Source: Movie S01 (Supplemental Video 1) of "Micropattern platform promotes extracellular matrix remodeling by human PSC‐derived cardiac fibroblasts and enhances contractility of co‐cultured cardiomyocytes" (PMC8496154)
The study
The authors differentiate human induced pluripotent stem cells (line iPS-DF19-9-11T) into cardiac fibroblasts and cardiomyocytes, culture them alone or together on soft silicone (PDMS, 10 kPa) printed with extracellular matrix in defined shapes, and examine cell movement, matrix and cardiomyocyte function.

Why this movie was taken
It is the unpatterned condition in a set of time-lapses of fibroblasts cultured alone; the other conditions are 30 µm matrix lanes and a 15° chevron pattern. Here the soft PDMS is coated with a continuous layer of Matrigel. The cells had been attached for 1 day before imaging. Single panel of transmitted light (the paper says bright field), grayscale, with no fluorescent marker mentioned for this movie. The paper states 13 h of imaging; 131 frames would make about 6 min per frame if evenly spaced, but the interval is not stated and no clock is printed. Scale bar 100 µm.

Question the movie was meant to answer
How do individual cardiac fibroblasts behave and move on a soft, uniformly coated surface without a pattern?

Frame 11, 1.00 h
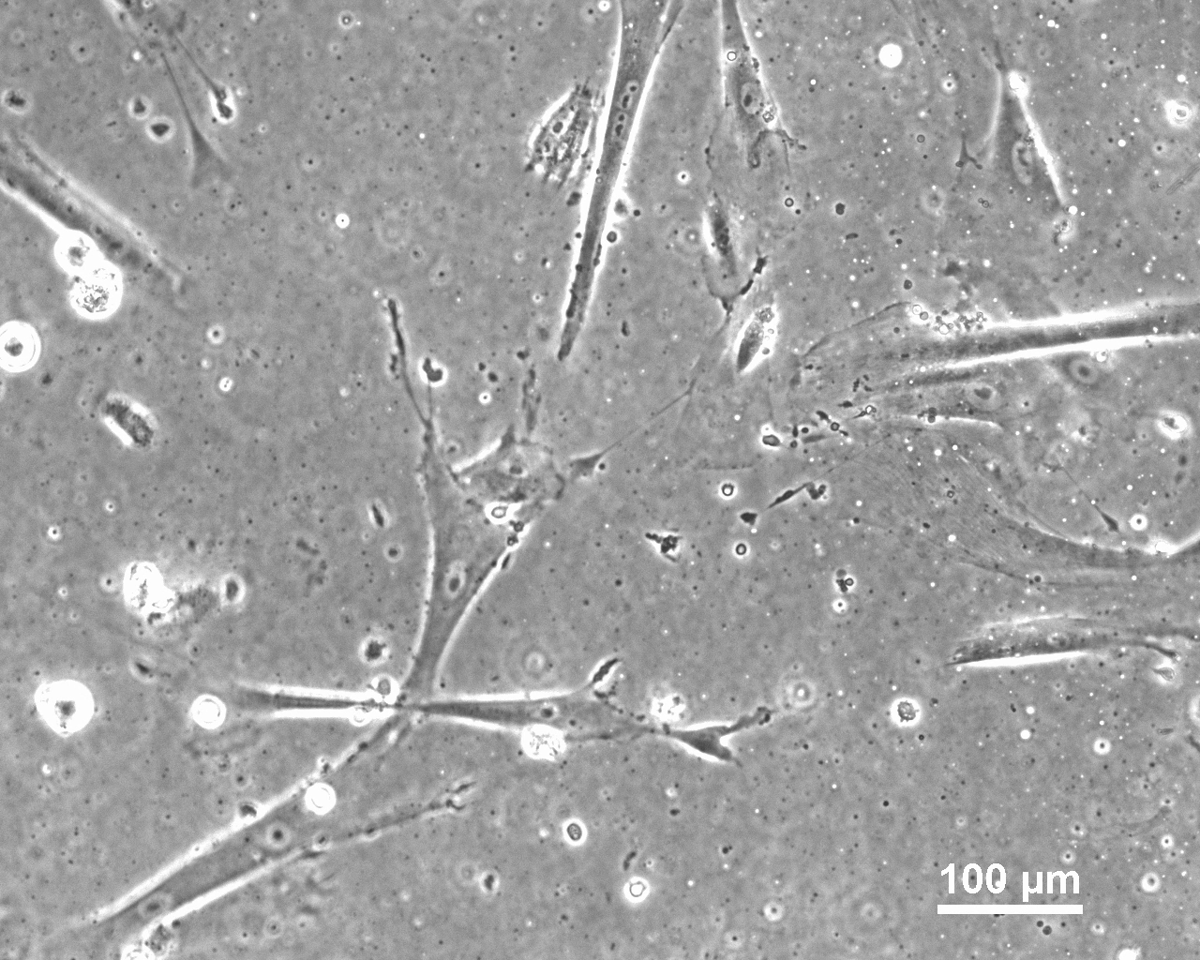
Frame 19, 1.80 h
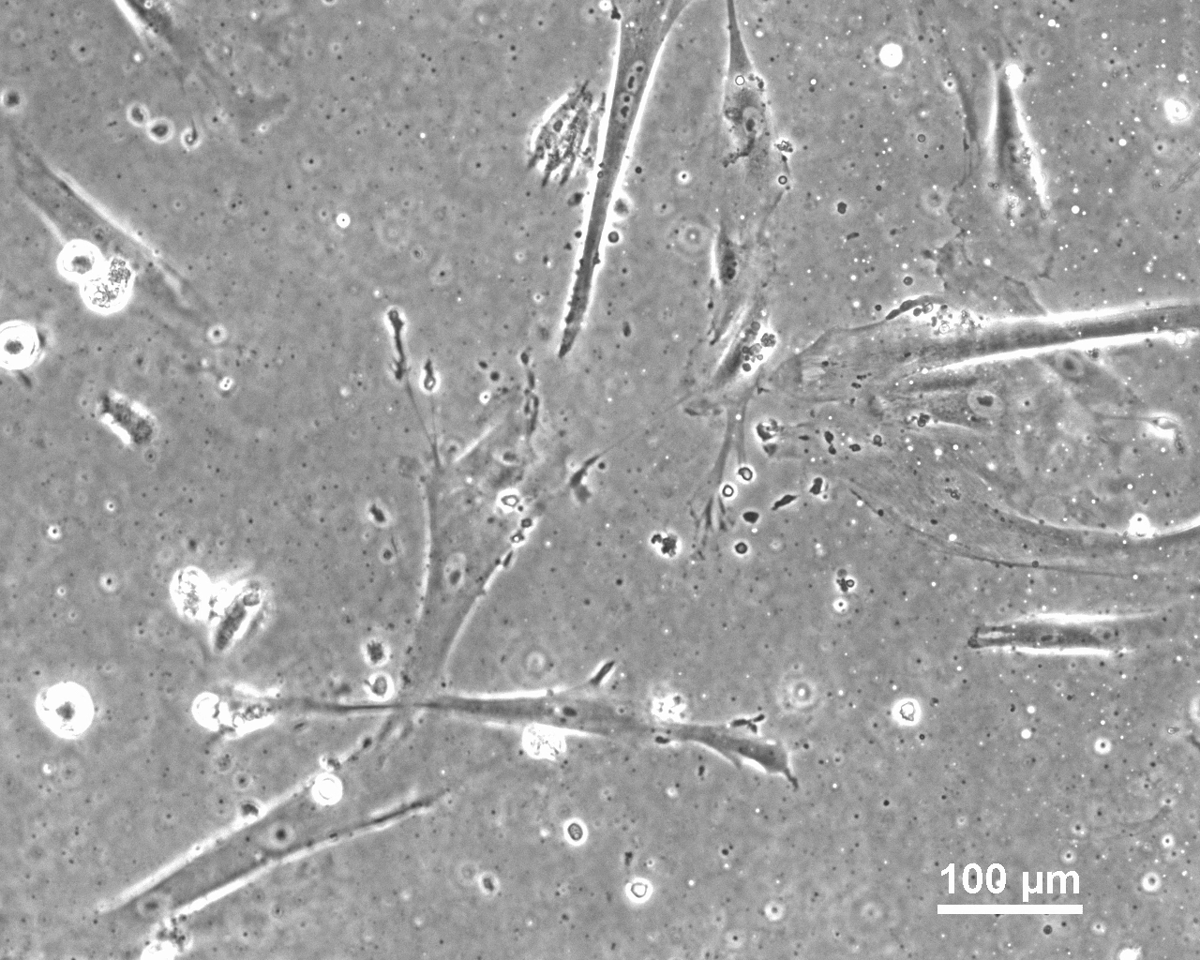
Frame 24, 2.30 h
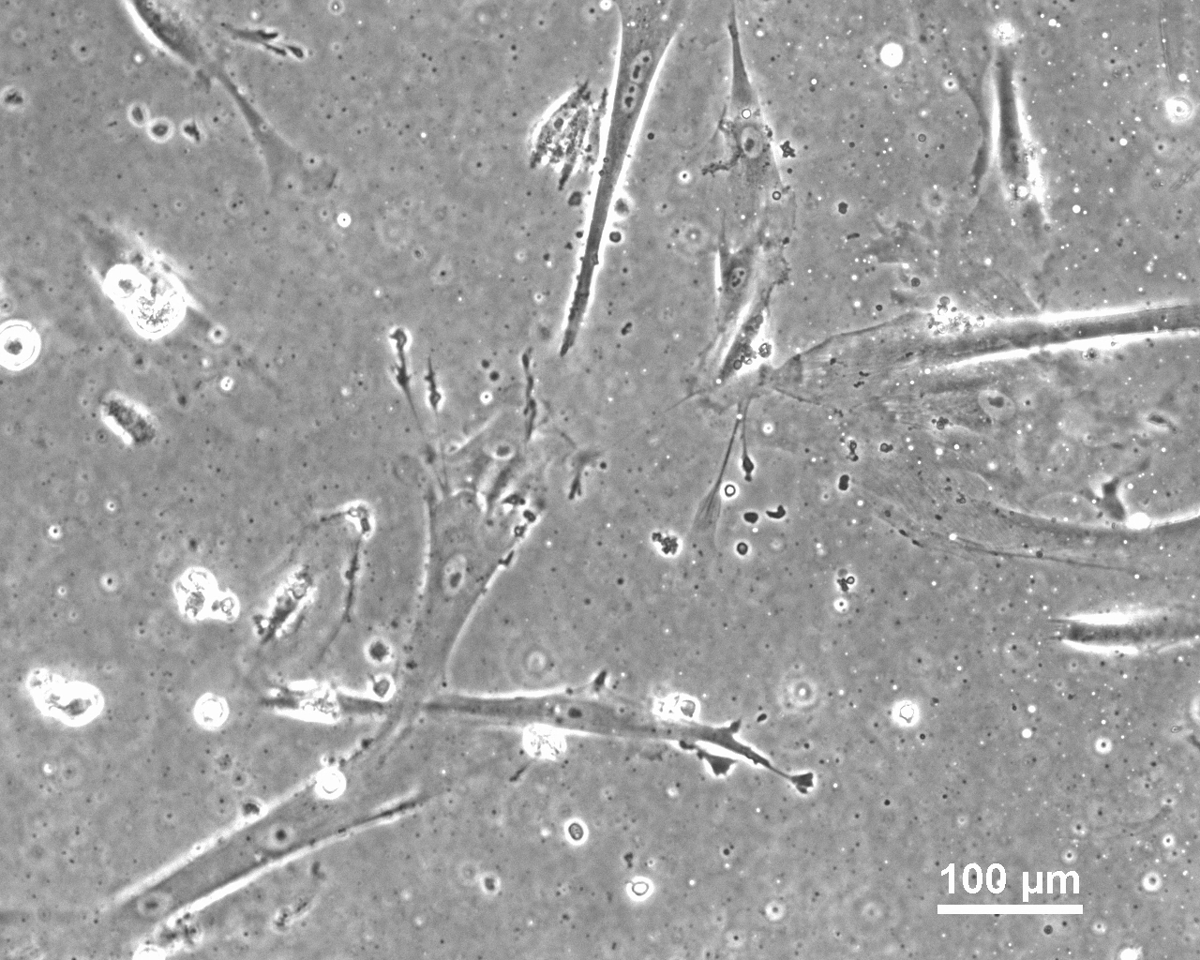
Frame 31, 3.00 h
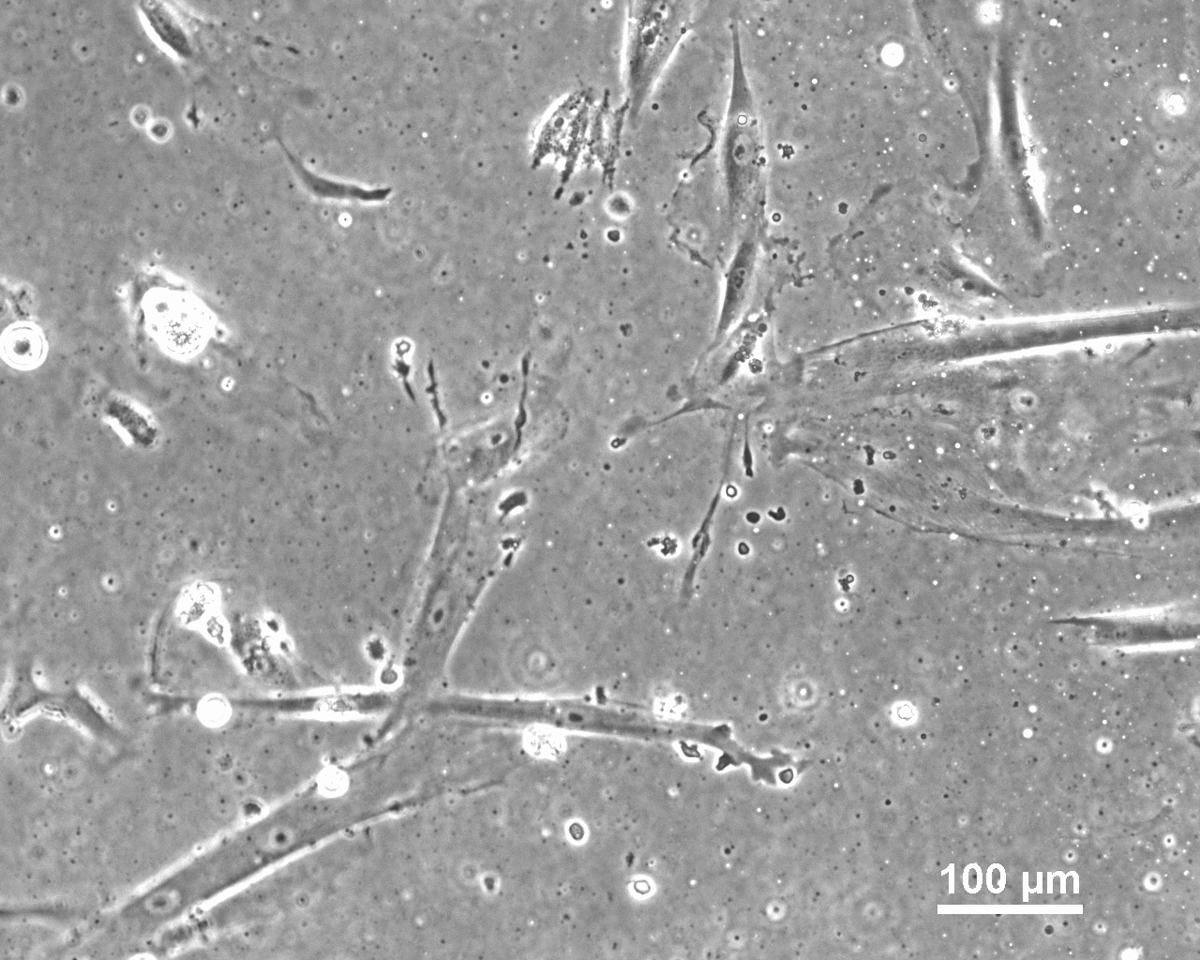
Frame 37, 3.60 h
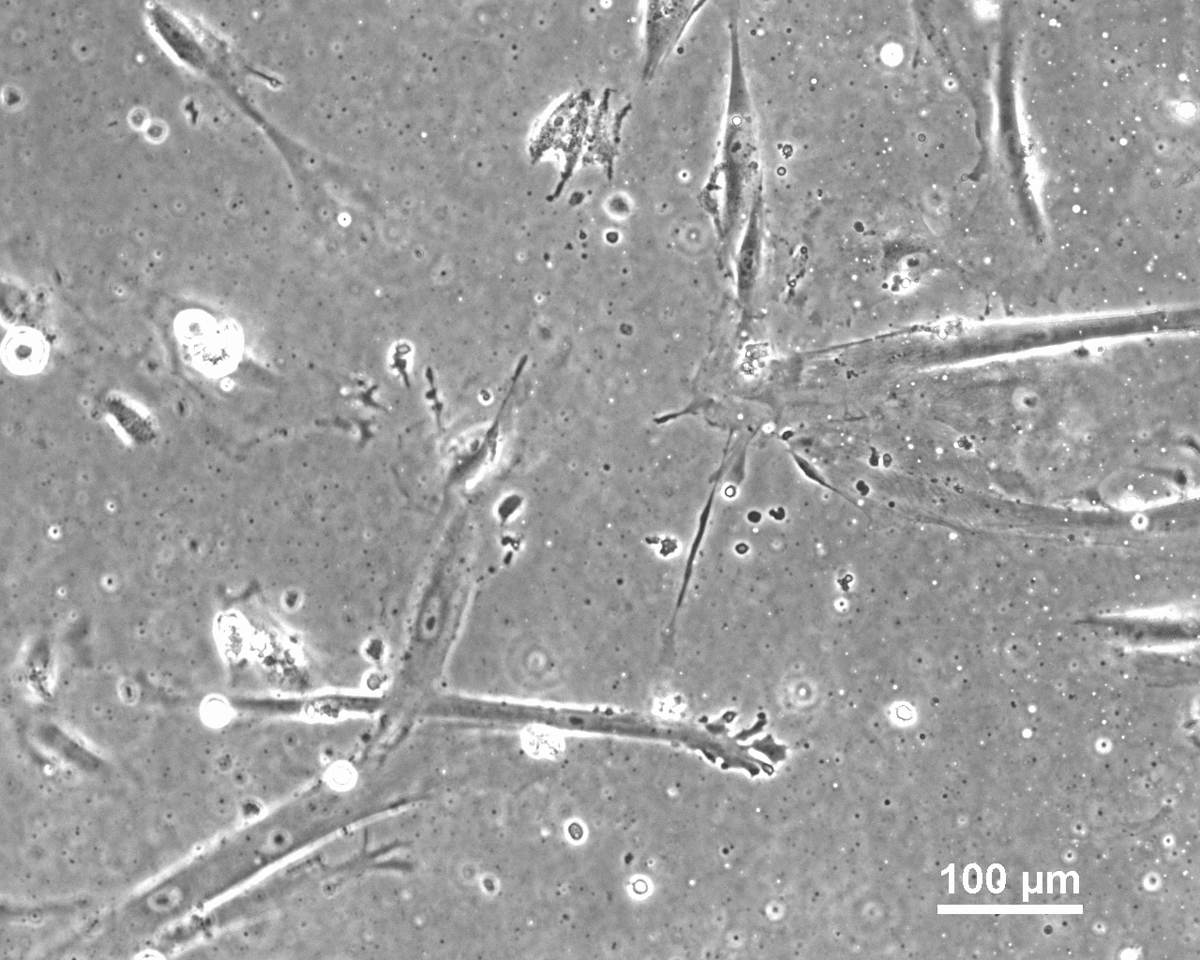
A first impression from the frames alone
A piece shed from the forked cell's arm tip lies still for hours, then is carried away by a different fibroblast. Seen: the forked cell's upper arm ends in a dark beaded tip at about 0.7 h. By about 2.6 h a bright-rimmed piece at that site is no longer clearly joined to the arm, and it barely moves until about 5.2 h. The sphere-bearing cell reaches it at about 5.5-5.9 h. From then on the piece sits on the far side of that cell's nuclear region and moves with the cell to 13 h. The notes did not link these stages. Known: fibroblasts can bind and engulf debris. Inference: one cell's shed tip becomes a neighbour's cargo, held on the surface or internalised. This would be transfer of membrane and cytoplasm without a bridge between living cells.

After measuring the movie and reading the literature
A cell's discarded tip is hauled off by another
In one event, a crawling human heart fibroblast leaves the end of an arm stuck to the surface, and about three hours after the connection is lost from view a different fibroblast reaches the piece and carries it along for the rest of the movie; whether the piece is swallowed or only stuck on is not known.

In one event of one followed in full, a piece shed by one human cardiac fibroblast was carried off by another. The key further test, whether the piece is engulfed or only stuck on, cannot be made in a single phase-contrast plane, and no transfer of contents is shown.

During the first half hour a forked cell extends a thin arm upward. Its end condenses into a dark beaded tip, the neck thins to a thread, and by 2.6-2.7 h no thread is visible. The tip stays, changing shape, within 2-3.5 um of its place over frames 28-48, while the background does not shift.

Protrusions of neighbours touch or pass it over frames 43-56, and by frame 53 it has moved about 8 um, before the eventual carrier clearly attaches. That first shift cannot be credited to the carrier. Between frames 57 and 64 an edge of the cell bearing two bright spheres reaches the piece, which pivots into line, folds in its tail and later compacts to a ring. It travels a net 113 um by frame 131 as the sphere moves 71 um. The two do not move rigidly: their separation falls from 61 to 44 um between frames 87 and 93. Drift of at most 4 px cannot account for this. Late positions are hand-anchored, because the automatic track failed near frame 87.

Both refutations offered by the first reader, later-landing debris and original ownership by the carrier, are contradicted by the frames. Which cell in the fork owned the arm keeps a small doubt.

Other items in the field are swept up, in about three sequences seen by eye: beads, a bead cluster and a large dark fragment left near the upper-left cell. Only the fragment, and less surely the beads, have a visible shed origin. The beads are soon behind the small cell that moved them, and another bead is moved and then left. These releases favour holding on the surface over engulfment. In S02 a clump and an oval body are touched and left. No clear repeat was found in three other movies, though they were sampled only in part.

The source passages and Figure 3 treat this movie for migration only; Figs S1-S10 were not opened. Shed membrane collected by neighbours is known, for fibroblast tracks and migrasomes. What is left is the large size and whole carriage in a single event. Two membrane dyes with a pH-sensitive dye would settle uptake.

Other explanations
1. Later-landing debris: against, identity is continuous by shape over frames 28-68; ~2%.
2. The piece always belonged to the sphere-bearing cell: against, that cell lay at the upper left while the tip formed; ~2%.
3. The arm belongs to another cell overlapping the fork: outlines overlap, so not excluded; ~10%; still a transfer between cells.
4. Engulfment with transfer of contents: allowed, no test possible here; ~20%.
5. Stage drift: background at most 4 px against about 160 px; excluded. Medium flow: against, nearby background dots stay put; very unlikely.
6. Old debris coating the arm: against, the tip condenses from a faint extension in frames 3-8; ~5%.
7. Several cells moved the piece, not only the carrier: partly true for the first 8 um, before frame 57.

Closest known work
Nearest: PMC10431708 (opened, passages). Migrating fibroblasts leave integrin-anchored membrane tracks; following cancer cells adhere to, pinch and engulf them. Same: material left by a fibroblast is taken off the surface by another cell. Differs: fine tubules, cancer-cell recipient, piecemeal uptake.
PMC9023195 (opened, passages): migrasomes on retraction fibres detach and are taken up by surrounding cells; 0.5-3 um in NRK cells. Same: shedding, thread break, collection. Differs: roughly ten times smaller.
PMC5712531 (opened, one abstract passage): fibroblasts engulf apoptotic cells. Differs: dead cells.
PMC9381800 (not opened, abstract only): non-professional phagocytosis.
Left as new: one example of a piece tens of um long going whole from one human cardiac fibroblast to another on soft matrix, with uptake unknown.

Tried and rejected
Whole-movie automatic track: lost the piece near frame 87. Single static ring as drift landmark: failed when cells passed, replaced by many patches. Same sequence in S02, S03, S04: no clear case. My earlier statement that the piece moved only after the second cell's contact is withdrawn: about 8 um of shift came first. My earlier word 'routinely' is withdrawn: one event was fully followed. Searches for large shed fragments taken by neighbouring fibroblasts found nothing closer.

